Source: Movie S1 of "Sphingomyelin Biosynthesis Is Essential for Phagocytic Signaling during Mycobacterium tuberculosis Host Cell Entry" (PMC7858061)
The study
The authors ask whether the host cell's own production of sphingolipids, lipids enriched in the plasma membrane, plays a part in how phagocytes take up mycobacteria. They compare normal cells with cells whose sphingolipid synthesis is blocked by drugs or by gene knockout.

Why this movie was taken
It is part of the live imaging of actin in mouse RAW264.7 macrophages exposed to Mycobacterium marinum, a relative of the tuberculosis bacterium. Left panel (labelled WT): wild-type cells. Right panel (labelled Sptlc2): Sptlc2-/- knockout cells, which lack a subunit of the enzyme for the first step of sphingolipid synthesis. Red is LifeAct-mKate, which labels filamentous actin in the macrophages; green is GFP made by the bacteria, which often occur as clusters. Time-lapse confocal images, one every 15 s, with a clock in each panel running from 0 to 585 s. Scale bar 5 µm.

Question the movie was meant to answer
How does filamentous actin behave over time where bacteria touch the macrophage, what happens to those bacteria, and do wild-type and Sptlc2-/- cells differ in this?

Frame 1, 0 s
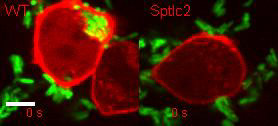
Macrophages engulf bacteria by remodelling the cortex, the actin meshwork beneath the plasma membrane. In phagocytosis generally, surface receptors bind the particle, and Rho-family GTPases and Arp2/3 drive branched actin growth. This pushes membrane around the particle as a cup, and actin is then cleared as the phagosome closes. Sphingolipids could matter here by organising receptors and signalling in the membrane. Sptlc2 loss blocks their synthesis at the first step, so the test is whether bacterial contact still triggers productive actin remodelling.

At 0 s, both genotypes already have M. marinum against their surfaces. The main wild-type macrophage has a thick LifeAct-rich cortex and holds a large bacterial clump within its outline, probably taken up earlier, though one optical plane cannot prove the clump is fully enclosed. A second cluster presses on the opposite side from outside, where the cortex is continuous and no cup arms embrace it; a faint GFP spot lies just inside. The knockout cell is touched by bacteria at several points, but none is evident inside it in this plane. Its cortex is mostly thin, thicker along one shoulder. The neighbouring wild-type cell is also thin-rimmed and dim, so LifeAct brightness alone cannot be read as a genotype effect; local changes at contacts over time will be more informative.

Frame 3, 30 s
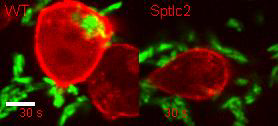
The knockout cell can still assemble actin locally near bacteria. By 15 s its shoulder thickening has thinned, while LifeAct builds along the opposite rim beside a faint GFP spot. By 30 s that rim has thinned again, leaving a compact LifeAct focus overlapping weak GFP just inside the edge. This may be a small phagocytic cup or an early uptake attempt, but enclosure is not shown. Rods lying along the other flank attract no comparable actin. The cell's profile shrinks sharply within 15 s as the surrounding bacteria also rearrange, so a shift in focal plane or cell position is likelier than true volume loss.

The main wild-type macrophage keeps its thick cortex and its clump, which looks smaller in this plane. At the opposite pole, the LifeAct-rich cortex draws into a blunt point between bacteria of the now looser cluster, probably a local protrusion. No arms surround them, and the faint internal GFP spot is gone from this plane, so uptake there remains unproven.

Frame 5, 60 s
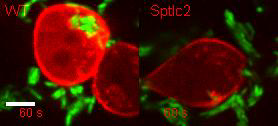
The knockout cell sustains the actin focus noted earlier, so sphingolipid synthesis is not strictly needed to start or hold local polymerisation near bacteria. By 45 s the focus has brightened and lengthened into a wedge running inward from the rim, overlapping weak GFP. At 60 s it is forked, and a bacterial cluster now lies against the membrane just outside. This fits a stalled or developing cup around a small bacterium, but an inward membrane fold would look similar, and no GFP has clearly moved deeper. The cell's profile has broadened again, supporting a change in position or focal plane rather than real volume loss.

In the main wild-type macrophage, the blunt point persists at 45 s, then is gone by 60 s, leaving a smooth, rounded cortex with the bacteria still outside, some now separated from it. The protrusion was probably brief probing or adhesion under tension that let go, not uptake. The internal clump remains.

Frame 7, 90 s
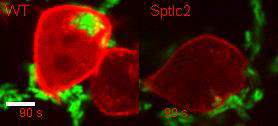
The wild-type macrophage renews its attempt at the bacterial cluster. By 75 s its rounded pole has drawn into a sharp LifeAct-rich corner with a thin spike between rods. By 90 s the whole pole tapers, and the spike sits further along, wedged between two groups of bacteria pressed against the cortex. Retraction at 60 s was therefore not the end of the interaction: the cell probes repeatedly, probably by local actin polymerisation, although adhesion to bacteria could also pull the cortex into a point. Nothing is enclosed there yet. Near the neighbouring cell, a GFP streak overlaps the thick cortex, possibly a bacterium being taken up or simply overlapping it.

In the knockout cell, the forked actin focus weakens and shrinks by 90 s, leaving a small spot overlapping GFP, while the outside cluster presses closely against the adjoining rim. Actin loss can follow cup closure or a failed attempt. With no GFP clearly moving inward, stalling or a focal shift remains as plausible as uptake.

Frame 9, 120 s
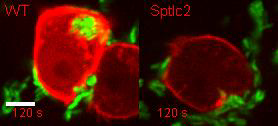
Both genotypes now reinforce actin where bacteria press in, but neither has completed an uptake. The wild-type macrophage replaces its thin spike with a broad, dense LifeAct block by 105 s. By 120 s this is a blunt wedge beside a long rod, and a small bacterial group sits in a shallow notch of the cortex, in the cleft with the neighbouring cell. This fits an early cup, probably built by branched actin growth, although bacteria squeezed between two cells could dent the cortex passively. LifeAct also thickens along the side facing the neighbour, with inward streaks that may be membrane folds.

The knockout cell rebuilds its actin focus by 105 s and strengthens it by 120 s, at one edge of a bacterial cluster that now indents the rim. The recovery argues against cup closure at 90 s and favours repeated attempts. The actin is one-sided, with no matching arm visible. Its pointed opposite end has drawn in, rounding the cell, perhaps by retraction.

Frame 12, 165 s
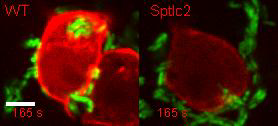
The wild-type macrophage now makes its most cup-like response yet. Its blunt wedge had rounded off by 135 s, but by 165 s a thin LifeAct-rich arm extends past the outer side of the bacterial group, which lies between this arm and the neighbouring cell. The round bacterium in the cleft, bordering the cortex at 120 s, increasingly overlaps LifeAct and now sits in a cortical pocket. Local actin polymerisation is probably pushing membrane around these bacteria, but closure is not shown. More bacteria line the opposite flank without drawing out arms. Inside, a LifeAct band forms between the clump and the darker, probably nuclear, region; it may be actin or folded membrane around that compartment.

The knockout cell loses its dense actin focus by 150 s, leaving diffuse signal over bacteria still at the rim: another attempt without evident uptake. It ruffles at its far corner, which then draws into a point. The whole rim is blurred and dim at 165 s, so a focal shift may exaggerate the loss.

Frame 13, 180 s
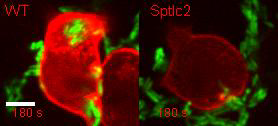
The wild-type macrophage turns its one-sided arm into a deep, two-sided cup. LifeAct now borders the bacterial group on its outer flank, across its inner end and along the side facing the neighbour, while rods that lay across the pocket point into it. Within 15 s the cell body has also spread along both sides. Branched actin growth is probably driving membrane forward around the bacteria, although the neighbour's cortex could contribute to the inner wall. The far end of the cup, with bacteria between its two walls, runs out of the field, so whether its mouth is open cannot be judged; this is probably engulfment in progress. The round bacterium higher in the cleft gains a LifeAct halo extending into the cell, suggesting a second, smaller cup. Small dark, LifeAct-edged spaces nearby may be folds or vesicles.

The knockout cell regains a compact LifeAct focus at its bacterial contact, again without matching arms. Its rim is sharp again, supporting a focal contribution to the loss at 165 s. It also spreads a broad, dim ruffle at the far corner, away from its main bacterial contact, so it can still protrude.

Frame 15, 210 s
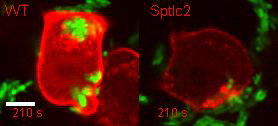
The wild-type macrophage now appears to draw bacteria inward. By 195 s the round bacterium from the cleft lies inside the cortex, with LifeAct on its inner face and a continuous LifeAct-rich rim between it and the neighbour. By 210 s most of that inner actin has gone, as expected when a closed phagosome sheds its coat, although one plane cannot prove sealing. The larger cup still reaches out of the field at 195 s; by 210 s it has shortened and rounded into a thick actin lobe around its bacteria as the whole pole retracts, probably by actomyosin contraction that pulls cup and cargo toward the cell body. Some GFP still reaches the lobe's edge, so this uptake may be incomplete.

The knockout cell mounts its strongest response yet: LifeAct at the bacterial contact roughly triples between 180 and 195 s, forming a thick band that persists at 210 s. A thin GFP streak now projects past the band into the cytoplasm, its tip about 4 µm inside the outline instead of about 3 µm, so some bacterial material may be edging inward, although a rod tilting into the plane would look the same. Most bacteria stay outside. Polymerisation is therefore available, but it spreads along the contact instead of visibly wrapping them.

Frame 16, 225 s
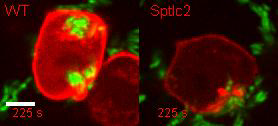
The wild-type macrophage now appears to complete the larger uptake. Its bacterial group, still reaching the edge of the actin lobe at 210 s, has moved inward as a compact body, and a thick, continuous LifeAct-rich cortex lies behind it. Actin is sparse on its inner face but persists on the outer side, with a mixed LifeAct and GFP streak trailing toward the shrinking lobe. This fits cup closure, probably with contraction at the mouth while actin clears from the base, although sealing cannot be proved in one plane. The smaller internalised group stays near the cortex with LifeAct on its outer side, and one small bacterium remains at the neighbour-facing edge.

The knockout cell reorganises its band into two dense foci flanking the small GFP streak, while LifeAct still curves along the adjoining rim. This is its first two-sided, cup-like arrangement, but the streak has not clearly moved deeper and most bacteria remain outside.

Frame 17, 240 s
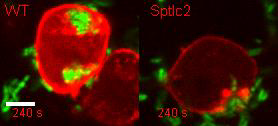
The wild-type macrophage is finishing the uptake by dismantling the cup. The actin lobe has shrunk to a small pointed nub, and the mixed LifeAct and GFP streak that linked it to the bacteria is gone. A thick, continuous cortex now separates the cargo from the outside, which strengthens the case for closure, though still in one plane. The two internalised groups now abut as one elongated body; their phagosomes may be crowded together or fusing, or the groups may always have been connected out of plane. LifeAct remains in patches at the edges of this cargo, so coat removal is probably incomplete. The cell rounds up, as expected when protrusive actin returns to the cortex. Fresh rods lie flat along the opposite flank without raising arms, so contact alone does not trigger a cup.

The knockout cell holds its two foci on either side of the thin GFP streak, while LifeAct along the adjoining rim thins. The streak still spans the gap without clear inward transport, so this cup appears stalled while the wild-type cell's has resolved.

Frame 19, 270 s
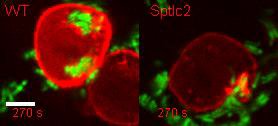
The wild-type macrophage completes its shift from engulfing to containing. The leftover nub flattens into the cortex by 255 s and is gone by 270 s, leaving a smooth, thick rim. LifeAct on the inner face of the elongated bacterial body is now no brighter than the cytoplasm, but it still borders the cortex-facing side and overlaps this body more than it does the older clump. The coat may be only partly shed, or the nearby cortex may overlap it. A cleared inner face behind a continuous rim still makes closure likelier. The LifeAct band beside the older clump also fades to smaller patches, which argues against a permanent actin shell there. One bacterium remains outside in the cleft with the neighbour, and flank rods still raise no arms.

The knockout cell now holds bright rods within its outline. They appear between its two foci from 255 s and are distinct by 270 s, and the area of GFP lying well inside the margin nearly doubles from 240 s. The outer focus lengthens inward into a thick band along them, while the inner one shrinks and the adjoining rim loses its LifeAct. This fits a deepening pocket with actin along its walls, although rods tilting into the plane could add to so quick a change. The GFP still joins bacteria outside, so uptake is not shown.

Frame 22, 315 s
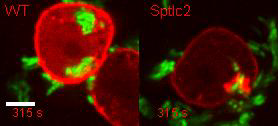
The knockout cell keeps its bacteria in an actin-walled pocket while part of the bacterial material separates deeper inside. Its two foci broaden and nearly join around the rods, with LifeAct over them about three times the cytoplasmic level at 315 s. The thin GFP streak that already reached ahead of the actin becomes a distinct spot in the cytoplasm by 300 s, while at 315 s a gap opens between the rods and the thinning cluster outside. This could be a slow, deep cup detaching its cargo, although movement of bacteria through the focal plane would look similar. Around targets too long to swallow, macrophages hold an actin cuff at the neck of an unsealed phagosome whose deeper part is bare (PMC5897098); the pattern here resembles that. Unlike the wild-type cup, this one has neither shed its actin nor gained a continuous cortex behind its cargo, so closure is not shown.

The wild-type macrophage keeps both bacterial bodies inside. LifeAct beside the older clump and along the neighbour-facing side swells again by 300 s, then breaks into small spots by 315 s, probably transient actin assembly around membranes or folds. LifeAct also overlaps the newer body a little more at 300 s. Rods now attach end-on to its flank, but no cup rises around them.

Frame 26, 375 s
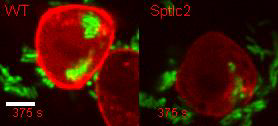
The knockout cell loses most of its dense actin and exposes the pocket beneath. The two foci hold through 345 s, separate and shrink by 360 s, and by 375 s leave diffuse LifeAct and small patches lining both sides of the rods. The rim now turns inward beside them, so they appear to sit in a fold that is still open to the outside, not in a sealed phagosome. The deeper GFP spot persists, rounded and nearly free of actin, and may be enclosed separately. This could be coat depolymerisation during a delayed uptake or an attempt being abandoned. The rods dim and the rim blurs together from 360 s, so a focal shift probably exaggerates the loss.

The wild-type macrophage keeps both bacterial bodies inside. LifeAct briefly gathers around a small GFP spot beside the older clump at 345 s and then disperses, perhaps transient actin assembly on a phagosome. Flank rods stay attached end-on or lie flat against the thick cortex, still without arms around them.

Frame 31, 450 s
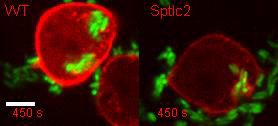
The knockout cell loses and then rebuilds actin around a pocket that is visibly open. At 390 s the rim folds inward on both sides of the rods, with a gap leading outside. LifeAct over them is less than half its 345 s level although the rods themselves are about as sharp, so the loss is probably real in this plane. LifeAct returns by 405 s as a compact focus at the rim-side end of the rods, peaks at 420 s and is roughly halved again by 450 s. The GFP streak resolves into several rods within the cell's outline, partly overlapping LifeAct, while the deeper GFP spot stays nearly actin-free. The pocket's mouth therefore probably keeps polymerising and losing actin without sealing, although part of the structure may lie out of plane. The opposite pole draws into a point against another cluster, without a cup.

The wild-type macrophage retains both bodies, and LifeAct flares beside the older clump at 435 s before dispersing. Its flank starts to respond: a faint bump below the end-on rods at 390–405 s subsides, then a small LifeAct-rich protrusion appears beside them at 450 s, perhaps a new probing attempt.

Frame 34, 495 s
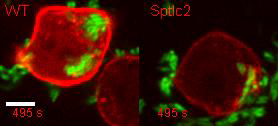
The wild-type macrophage turns its flank probe into a second cup, quickly. At 465 s there is still only a small LifeAct bump beside the rods, but by 480 s several LifeAct-rich fingers run between and along the end-on rods, with a continuous cortex behind them. By 495 s the fingers have merged into a dense outer lobe. LifeAct overlaps at least one rod there, and the cortex that lay behind the rods has opened into the cytoplasm. Branched actin growth has probably carried membrane around these rods while actin clears from the cup base, as in the first uptake. The cell becomes angular, drawn out toward this site, which suggests traction. Other rods stay outside, so closure is not shown.

The knockout cell's pocket begins to open out instead. Its rods line up by 480 s as a longer band running along the margin, with a LifeAct-rich rim on their inner side, and the layer of cell covering their outer side thins from about 2.3 to 1.3 µm between 465 and 495 s. LifeAct still overlaps the band and flanks it outside, and the band's rim-side end reaches bacteria outside the cell. The deeper GFP spot stays nearly actin-free and does not advance. The cargo may be slipping back toward the surface, or the cell may be retracting or turning around it; neither is a sign of sealing.

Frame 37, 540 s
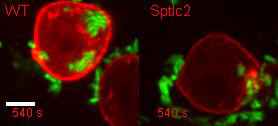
The wild-type macrophage appears to complete its second uptake within about a minute of the bump at 450 s. By 510 s a rod lies inside the cell, largely free of LifeAct, while the leftover lobe still projects behind it. By 525 s the lobe has smoothed into a continuous rim outside the rod, and by 540 s the cell has rounded up. This repeats the earlier order of base clearing, apparent closure and cup retraction, probably with actomyosin tension pulling the rim flat. At 540 s LifeAct gathers again over the rod's outer end beneath a thick cortex, so it may still be tethered there, and sealing is unproven in one plane. Neighbouring rods stay outside, so uptake is selective. A faint GFP body with LifeAct patches also lies beneath the cortex near the older clump at 510 s, below bacteria sitting outside; it may be another uptake or a piece of the clump.

The knockout cell regathers its diffuse actin into a dense focus over the inner end of its rods by 510 s, and it persists through 540 s. The other end of the row lies against the outer face of the rim at 510–525 s, with no cell covering it, so the pocket has become shallower, not sealed. By 540 s the rods bunch beside the focus and the rim draws outward next to them, but the deeper GFP spot does not advance.

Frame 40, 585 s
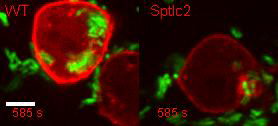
The wild-type macrophage finishes resolving its second uptake. The LifeAct-rich bulge tethering the rod's outer end flattens by 555 s, and by 585 s the rod lies just beneath a smooth, continuous cortex with only a weak LifeAct fringe. This fits a sealed phagosome losing its coat, still unproven in one plane. A new bacterial cluster reaches the same flank without raising a cup. Small GFP pieces lie between the two larger bodies, as they did on and off from 465 s, and another persists beneath the cortex near the older clump; shifting phagosomes or focus could explain them.

The knockout cell ends with its actin still engaged. Its focus persists through 570 s, then by 585 s spreads into a near-ring around the rods, densest on their inner face, exactly where the wild-type cups cleared. The deeper GFP spot fades, probably leaving focus. This may be late engulfment or actin reassembling on a pocket. In these two cells, then, Sptlc2 loss spares polymerisation, but actin cycles without clear resolution; one cell per genotype cannot establish the cause.

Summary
Macrophages take up bacteria by polymerising cortical actin into a cup, closing the membrane around the cargo, then stripping the actin coat. The wild-type macrophage, already holding a bacterial clump at 0 s, went through this sequence twice, as far as one plane can show. It first probed a cluster with transient points and spikes (30–120 s). It then built an arm and a two-sided cup (165–180 s, its far end out of the field), drew the bacteria in (195–225 s) and returned to a smooth cortex by 270 s, with actin gone from the cargo's inner face but still along its cortex-facing side. On its flank, a small protrusion at 450 s became a cup around rods by 480–495 s, and a rod lay beneath continuous cortex by 525–585 s.

The Sptlc2-/- cell also assembled actin at bacteria, but at one contact it was repeatedly built, lost and rebuilt: one-sided at 120 s, dense from 195 to 345 s with paired foci from 225 s, diffuse at 375–390 s, refocused at 405–420 s, dense again from 510 s and nearly ring-shaped around rods at 585 s. Rods came to lie within its outline from about 255 s, but in a fold still visibly open to the outside around 390 s, which became shallower by 510–525 s.

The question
The movie answers partly. In the wild-type cell, LifeAct gathers into a transient cup, bacteria move inside, and actin leaves the cargo's inner face within about a minute (165–225 s; again 450–510 s), with some LifeAct lingering on the outer side. In the Sptlc2-/- cell, dense LifeAct lasts at least 150 s in one bout (195–345 s) and then recurs, while rods reach an open pocket and most bacteria remain outside. The visible difference is therefore in resolving the cup, not in starting polymerisation. The authors' companion zymosan movie looks similar: a wild-type cell builds a cup and clears it by about 150 s, while LifeAct keeps building at particles on a knockout cell until that movie ends. In dendritic cells, too, Sptlc2 loss leaves random actin polymerisation but rarely a completed cup around Candida (PMC4592247). Complete uptake is unproven in either cell here because this is one optical plane. With one main cell per genotype, and focus shifts in the knockout, the movie cannot show that sphingolipid loss causes the difference.

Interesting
First, the knockout's actin reassembles at one contact after large losses. Focus contributes at 360–375 s, but at 390 s the rods are about as sharp as at 345 s while LifeAct over them has more than halved. The mouth of the pocket may hold a renewing actin cuff, as on unsealed phagosomes around long fungal hyphae (PMC5897098), or actin shut-off may fail, as when PI3K is blocked during uptake of large particles and actin persists in shallow cups (PMC4634337). I am moderately sure of the cycling, less of its meaning. Volumetric imaging with a membrane marker and an outside-only bacterial stain, in many cells and with sphingolipid add-back, would test this.

Second, LifeAct flares and disperses beside the wild-type cell's older clump (300–315, 345 and 435 s). This could be transient actin assembly on phagosomes, but folds or passing vesicles are plausible; confidence is low to moderate. Co-imaging a phagosomal marker, with Arp2/3 inhibition, would help.

Third, the bacteria-laden wild-type macrophage makes cups while many rods on its cortex are ignored, and its thin-rimmed neighbour, partly outside the field, shows no clear uptake. Earlier uptake might prime a cell, or cells may differ in receptors, tension or LifeAct expression. The heterogeneity is clear, its cause a guess. Tracking bacterial load, contact angle and endogenous F-actin across many cells would separate these.

